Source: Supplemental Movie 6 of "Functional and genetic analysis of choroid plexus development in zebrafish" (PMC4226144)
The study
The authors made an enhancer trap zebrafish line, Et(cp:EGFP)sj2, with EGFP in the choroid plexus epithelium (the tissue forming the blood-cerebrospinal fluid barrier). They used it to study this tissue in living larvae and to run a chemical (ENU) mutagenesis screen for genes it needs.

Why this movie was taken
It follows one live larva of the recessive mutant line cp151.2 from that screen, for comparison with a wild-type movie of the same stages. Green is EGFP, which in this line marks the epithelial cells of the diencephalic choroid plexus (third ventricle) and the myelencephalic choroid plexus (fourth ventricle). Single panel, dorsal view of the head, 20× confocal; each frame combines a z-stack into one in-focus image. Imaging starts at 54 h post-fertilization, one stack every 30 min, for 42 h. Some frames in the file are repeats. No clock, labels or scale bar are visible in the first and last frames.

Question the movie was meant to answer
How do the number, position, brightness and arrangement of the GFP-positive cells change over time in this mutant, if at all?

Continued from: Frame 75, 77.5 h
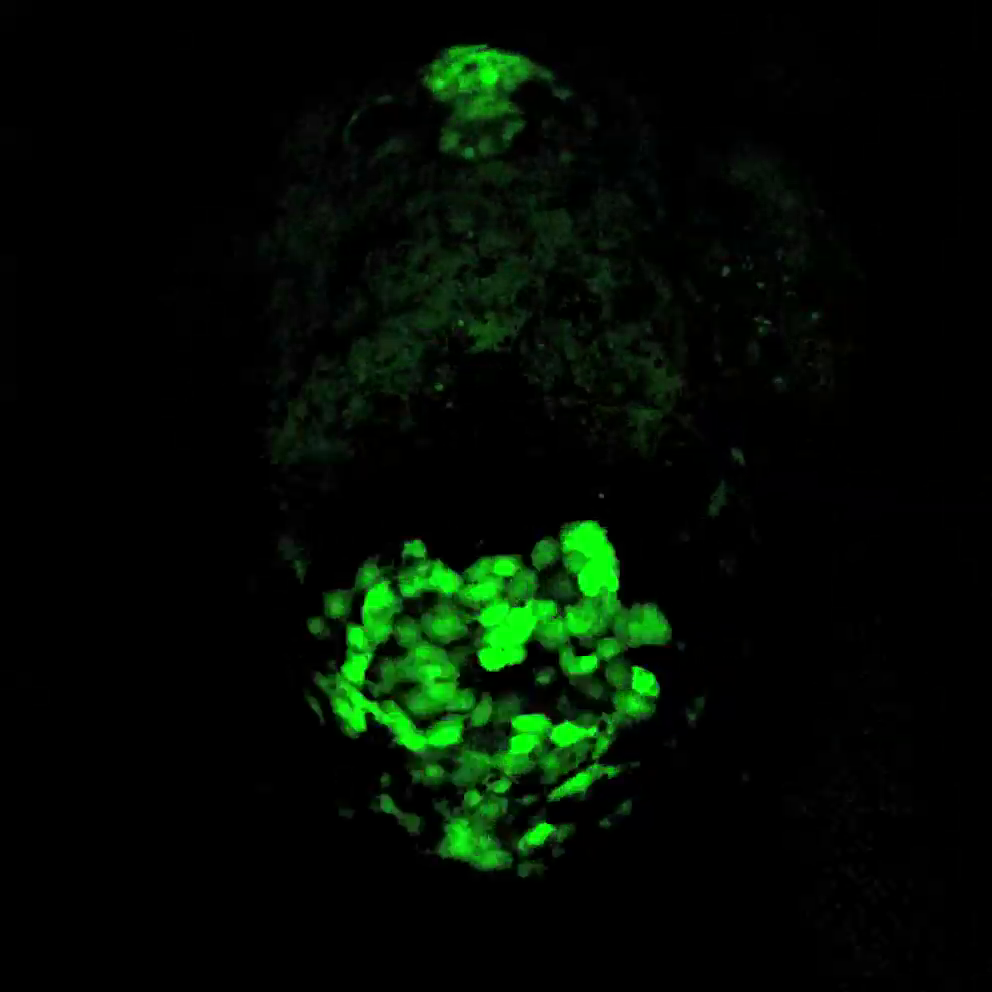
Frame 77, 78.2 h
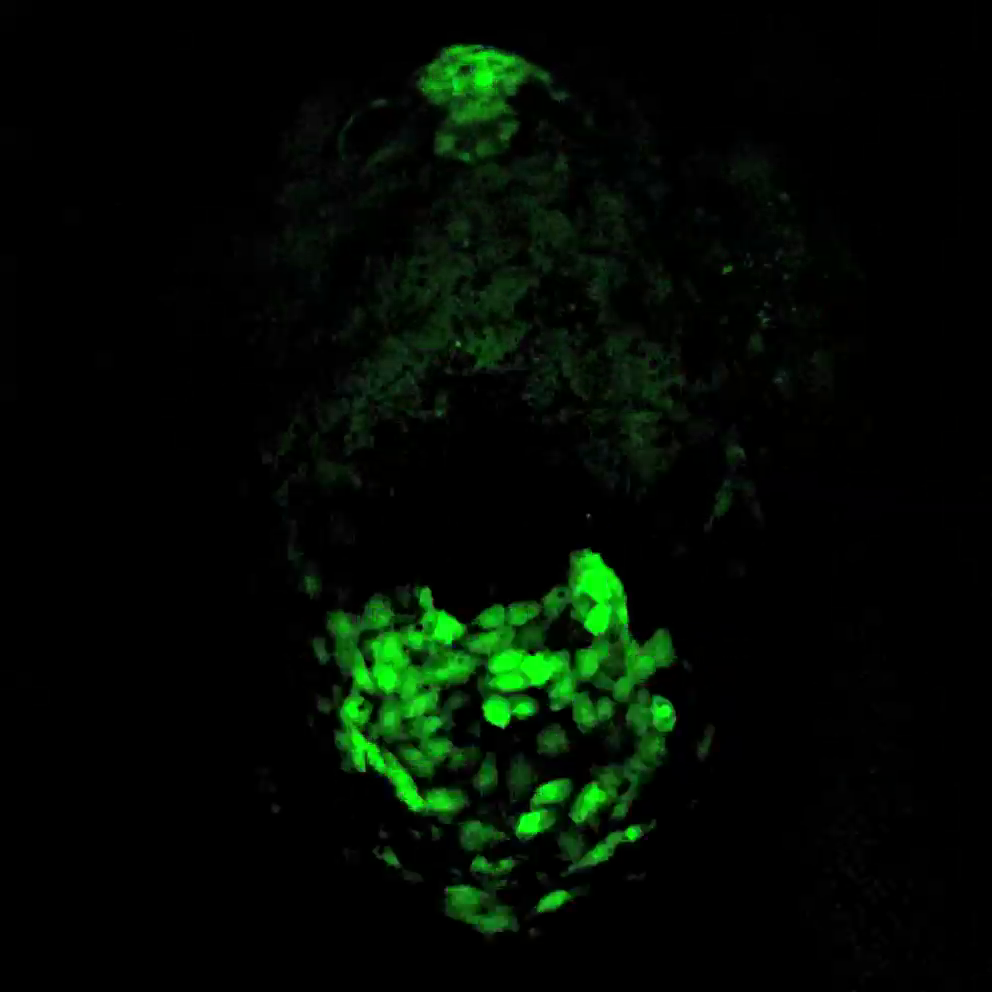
The mutant's hindbrain plexus epithelium spreads further along the head's length, a change that looks more like the roof being stretched or tilted than like cells migrating. The cells move rearward together, all within one imaging step, but unequally: the front corner shifts least, while the arc behind the centre and the rearmost cells shift about half as far again. Width hardly changes and the diencephalic plexus stays almost still, so the unlabelled space between midbrain and plexus lengthens by about 15%.

The central cluster now resolves into a crosswise group with a separate pair behind it, and weakly labelled single cells lie spaced across the gap to the rear. Neighbour order is largely kept, so contacts are probably being pulled apart or simply seen more face-on, rather than cells dispersing. Ventricular inflation is possible, but pitching of the head explains the graded shift as well. On the fuller flank, the bright border breaks into individual cells at its front but persists as a slanting strand behind, supporting a curved edge seen from a new angle. Rear cells look fewer and dimmer, though loss is not shown.

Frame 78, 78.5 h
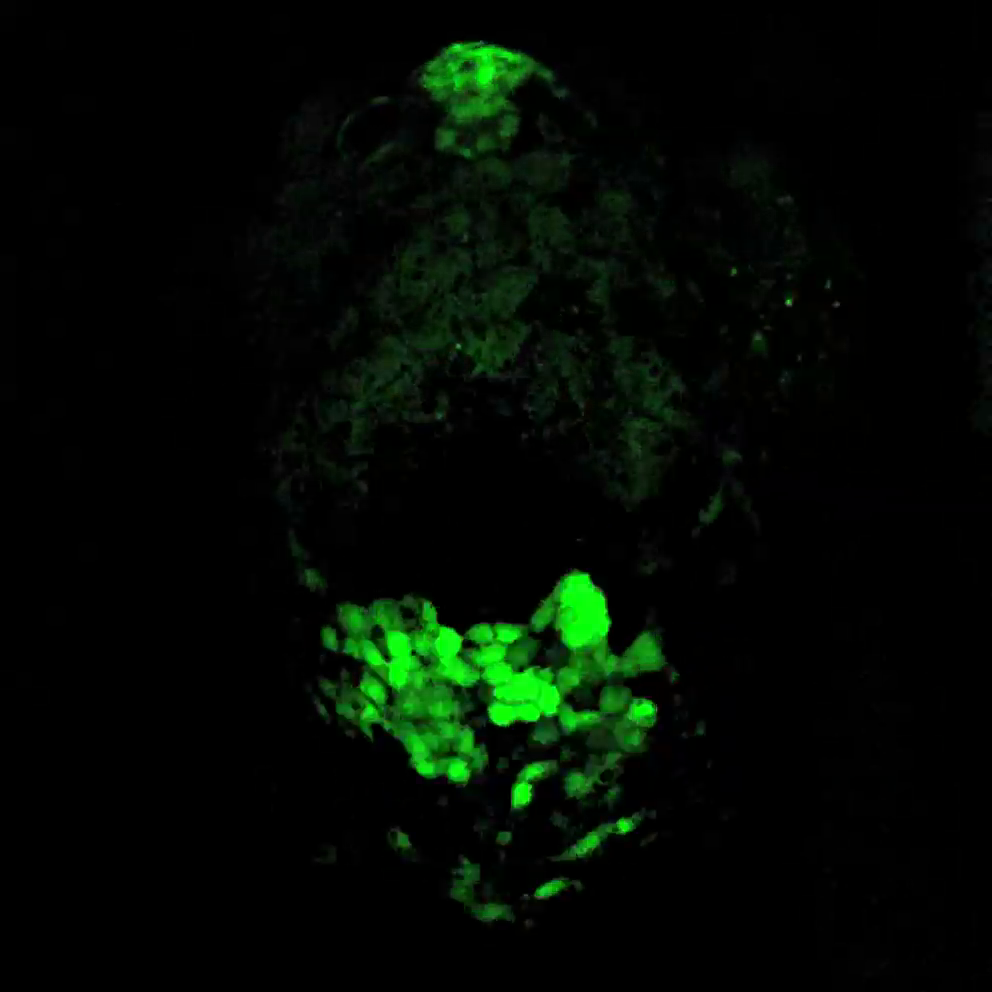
The mutant's hindbrain plexus epithelium recoils from the stretch of the last hour, drawing together from both ends within one imaging step. Front cells, including the strongly labelled corner group and the crosswise central group, move rearward, while the arc behind the centre moves forward. The central pair stays nearly in place, so the crosswise group closes onto it and the cluster is compact again. On the fuller flank, the bright slanting strand becomes a packed border of rounder cells, and the outer cells of the sparser flank sit slightly nearer the midline.

The diencephalic plexus barely moves, so opposed shifts in the hindbrain fit a local slackening of the roof better than the whole-head pitching I favoured at 78.2 h. The unlabelled space in front does not shrink, so nothing here shows that ventricular pressure has fallen. Active contraction is possible, but such quick reversal suggests that the cells were carried passively. Weakly labelled cells behind the cluster largely disappear and gaps open there; folding or focus could hide them, so loss is unproven, as is lasting convergence.

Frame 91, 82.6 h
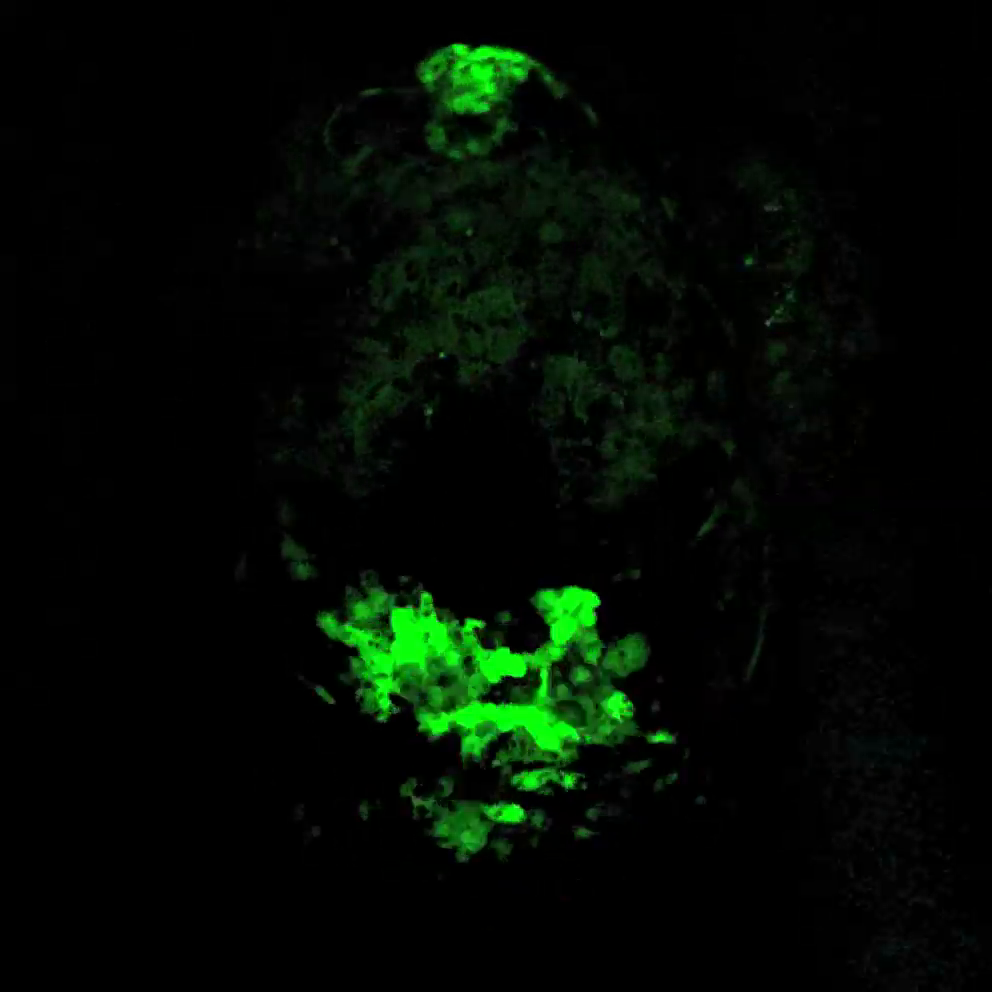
The mutant's hindbrain plexus epithelium compacts along the head's length, and its rear cells join into a crosswise band. The arc behind the centre moves steadily forward as the rear border of the fuller flank flattens; they nearly meet by 80.7 h, then merge into a thick band by 82.6 h. The rearmost patch also advances, but the field's width hardly changes, so this is front-to-back shortening, not midline convergence.

Because shortening continues for four hours without reversing, the quick slackening I proposed at 78.5 h cannot be the whole explanation. Cell adhesion and contraction probably contribute, though gradual head pitching could also foreshorten the roof.

Contacts still remodel: the front-corner group forms a broad bridge to the centre by 81.4 h, which then thins, while a narrow strand reaches the rear band at 82.6 h. Small round unlabelled pits appear from about 79 h in a bright cell of the sparser flank, and by 82 h the weakly labelled tissue just behind the rear band is lacy with them. They may be vacuoles or trapped fluid; crowding or stress could also explain the ragged outlines of many cells. In the diencephalic plexus, the rear cells increasingly ring an unlabelled centre, possibly a lumen or non-epithelial tissue.

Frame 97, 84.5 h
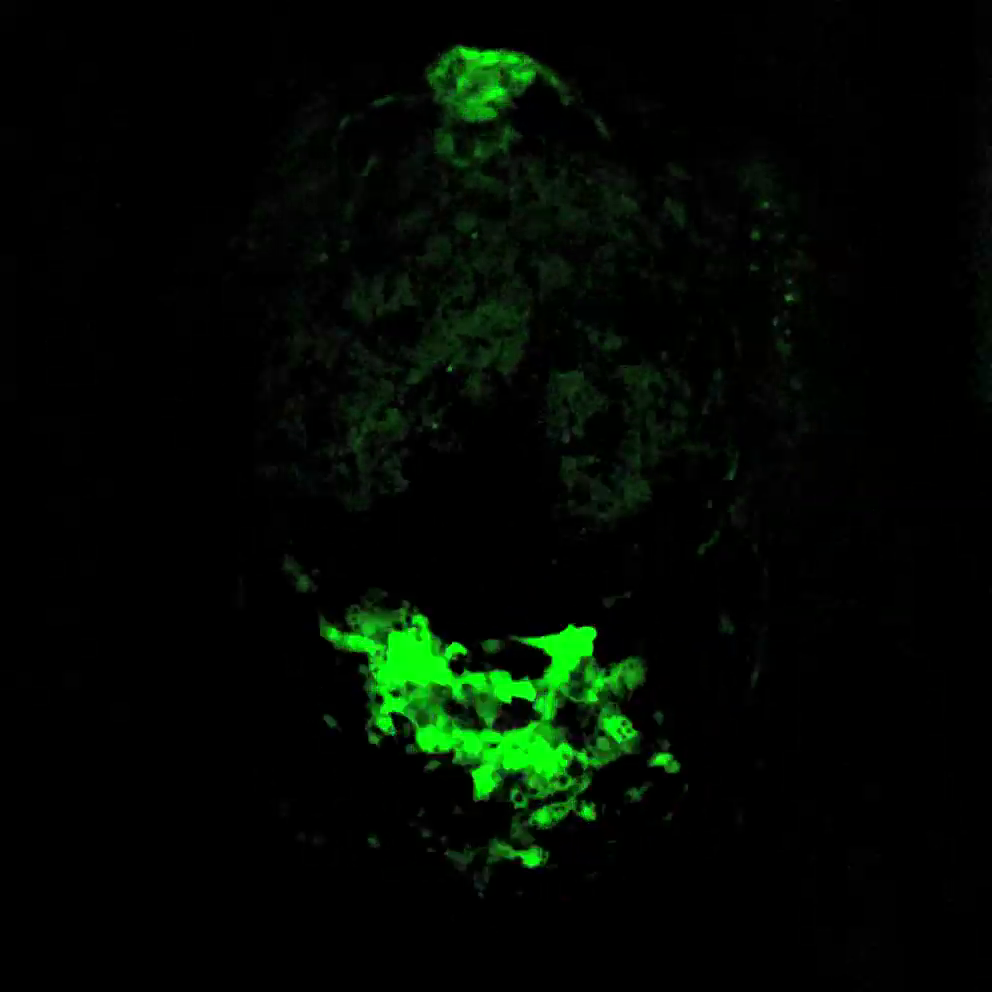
The mutant's hindbrain plexus epithelium keeps remodelling its contacts, while its forward movement reverses. From 83.3 h the front-corner group extends a tapering process toward the midline, reaching most of the way across the front gap by 84.5 h. This could be an active protrusion, or cells drawn out under tension. The strand from this group to the rear band also persists and thickens, so that contact is probably real.

The whole field moves rearward while the diencephalic plexus barely shifts, its front slightly more than its rear. Shortening therefore holds, but the advance of the rear band that I linked to contraction at 82.6 h was at least partly passive or due to changing tilt. Width is unchanged.

The unlabelled pits of the previous hours become larger, round, EGFP-rimmed holes, clearest behind the rear band and in the sparser flank. They may be vacuoles, fluid-filled spaces or unlabelled cells; stress is possible, but death is not shown. The rearmost patch thins and dims, through either cell loss or focus.

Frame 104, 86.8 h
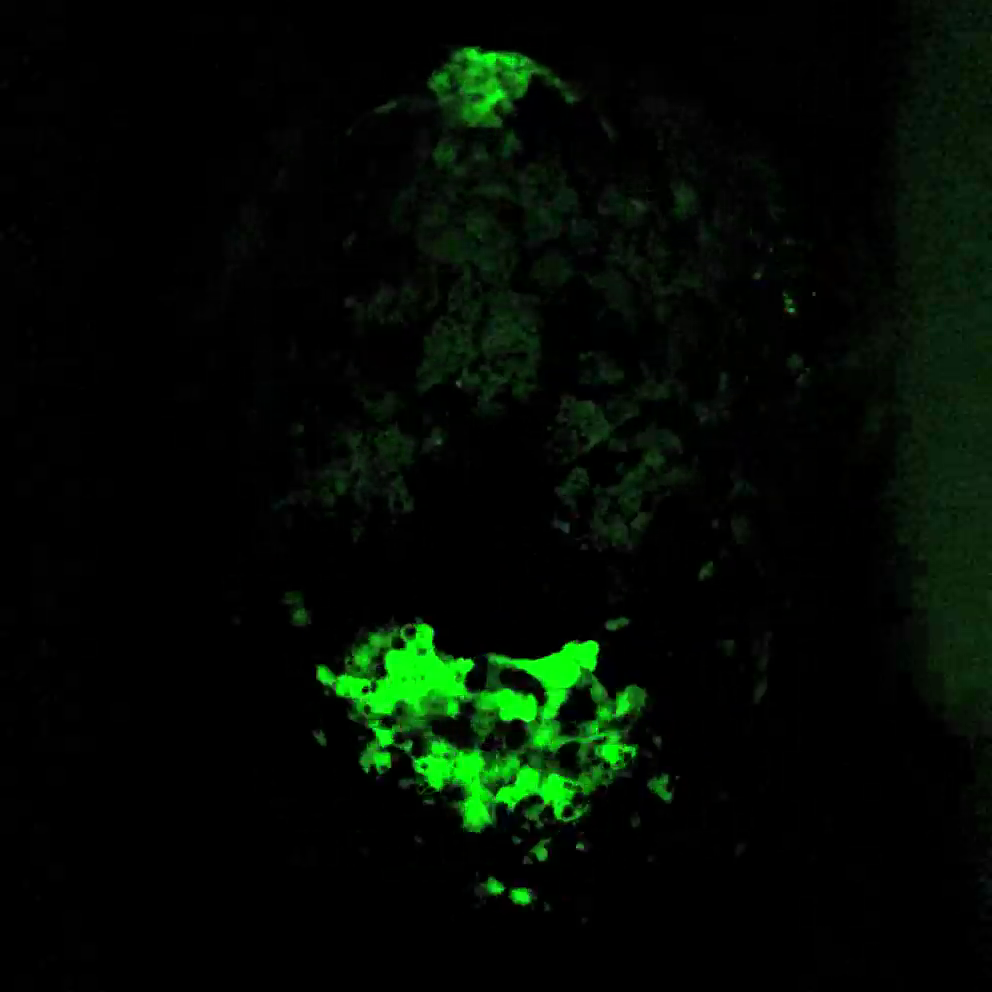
The mutant's hindbrain plexus epithelium gains a front contact while losing its continuous rear band, so cell contacts are still turning over rather than settling into a compact plexus. The front-corner process thickens at its base, meets weakly labelled cells at the midline by 86.1 h, and arches over a small unlabelled gap by 86.8 h. Its two-hour persistence favours a real cellular bridge, though crawling and tension remain indistinguishable.

The rear band breaks into clumps from 85.2 h and stays broken. Rear cells move backward about twice as far as front ones, with the diencephalic plexus nearly still, so the shortening I said held at 84.5 h is partly undone. Roof stretching could pull weak contacts apart; pitching of the head could also contribute. Width hardly changes.

The rimmed holes persist, including at the fuller flank's front, making vacuoles or enclosed fluid spaces plausible. The rearmost patch resolves into two separating cells, while some nearby cells and the diencephalic plexus's rear ring fade, perhaps through focus; death is not shown.

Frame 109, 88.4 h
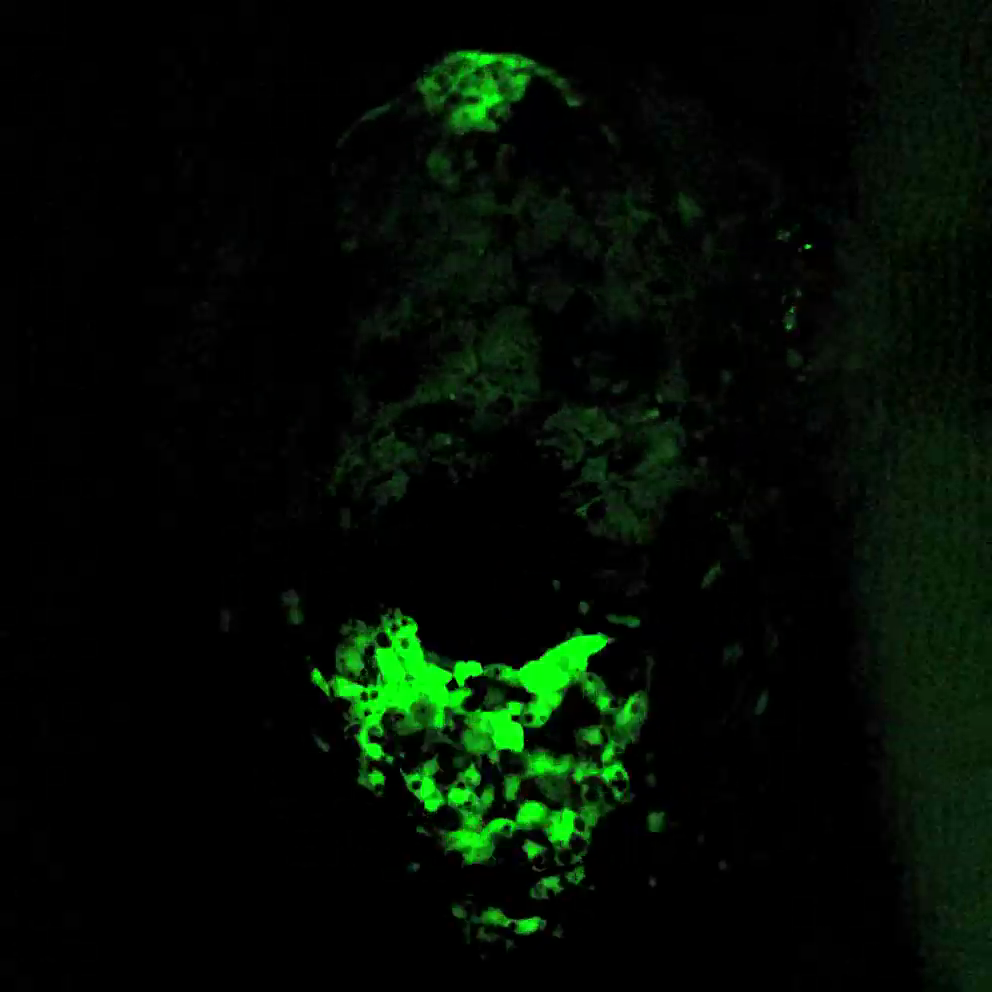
The mutant's hindbrain plexus epithelium lengthens front to back and opens into a lacy network. The front margin of the fuller flank edges slightly forward while the central cluster and rear cells move backward, and the diencephalic plexus hardly shifts. Such opposed movement fits stretching of the roof, perhaps by ventricular fluid, better than simple drift, though pitching could add to it. Most of the shortening noted at 82.6 h is thus undone, and width still barely changes.

Rimmed holes, first seen as scattered pits, now occur in cells and spaces across the rear and both flanks, including many ring-shaped profiles. Vacuoles or fluid pockets between cells seem likely, with stress or thinning possible. In the wild-type larva only one to three such holes lie at the plexus's rear tip, so the holes themselves are not unique to this mutant, but their abundance is different.

The front contact also thins: the smooth midline arch breaks up at 87.7 h, and by 88.4 h the corner group has drawn outward, leaving only weakly labelled cells between it and a bright lobe that reaches the midline from the tip of the fuller flank. The bridge is weakened rather than stable. The diencephalic plexus widens slightly and looks more mesh-like.

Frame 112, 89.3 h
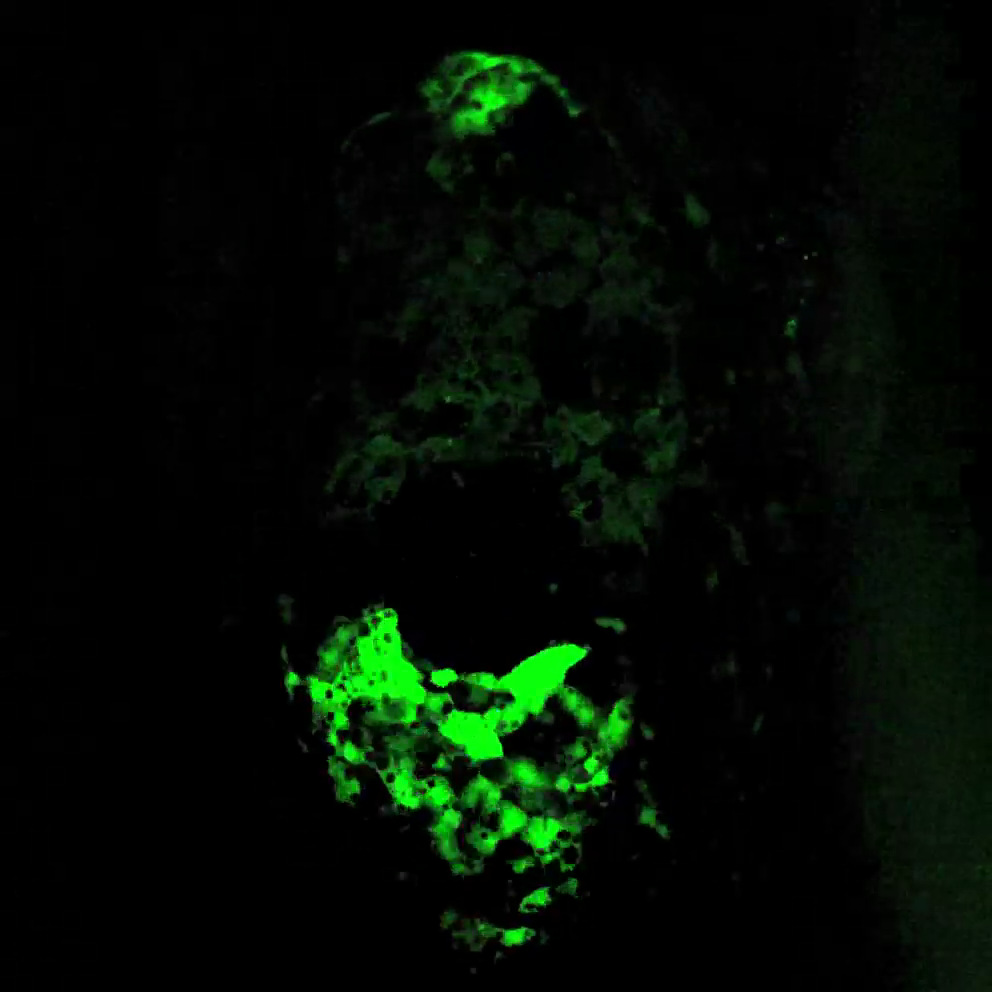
The mutant's hindbrain plexus epithelium shifts sideways toward the fuller flank in two steps, while its cells largely keep their neighbours. The central cluster moves farther than the outer sparser flank, and the diencephalic plexus barely moves. Rolling of the head or sideways flexing of the roof could carry raised central cells farthest, so this is not evidence of midline convergence.

Local packing remains uneven. The central cluster widens into one bright block in the first step and stays so, through tighter packing, a changed view or saturated EGFP. The small midline lobe, continuous with the tip of the fuller flank an hour and a half earlier, now stands clear of it and then shrinks, so the flank has probably parted from its leading cells, though a faint contact may be hidden.

Rimmed holes persist, and finer ones pit the outer fuller flank by 89.3 h, favouring spreading vacuoles or fluid pockets over brief optical gaps. Thin strands now stand out in the diencephalic plexus as EGFP between them dims, perhaps through thinning or focus. Neither plexus shows clear cell loss.

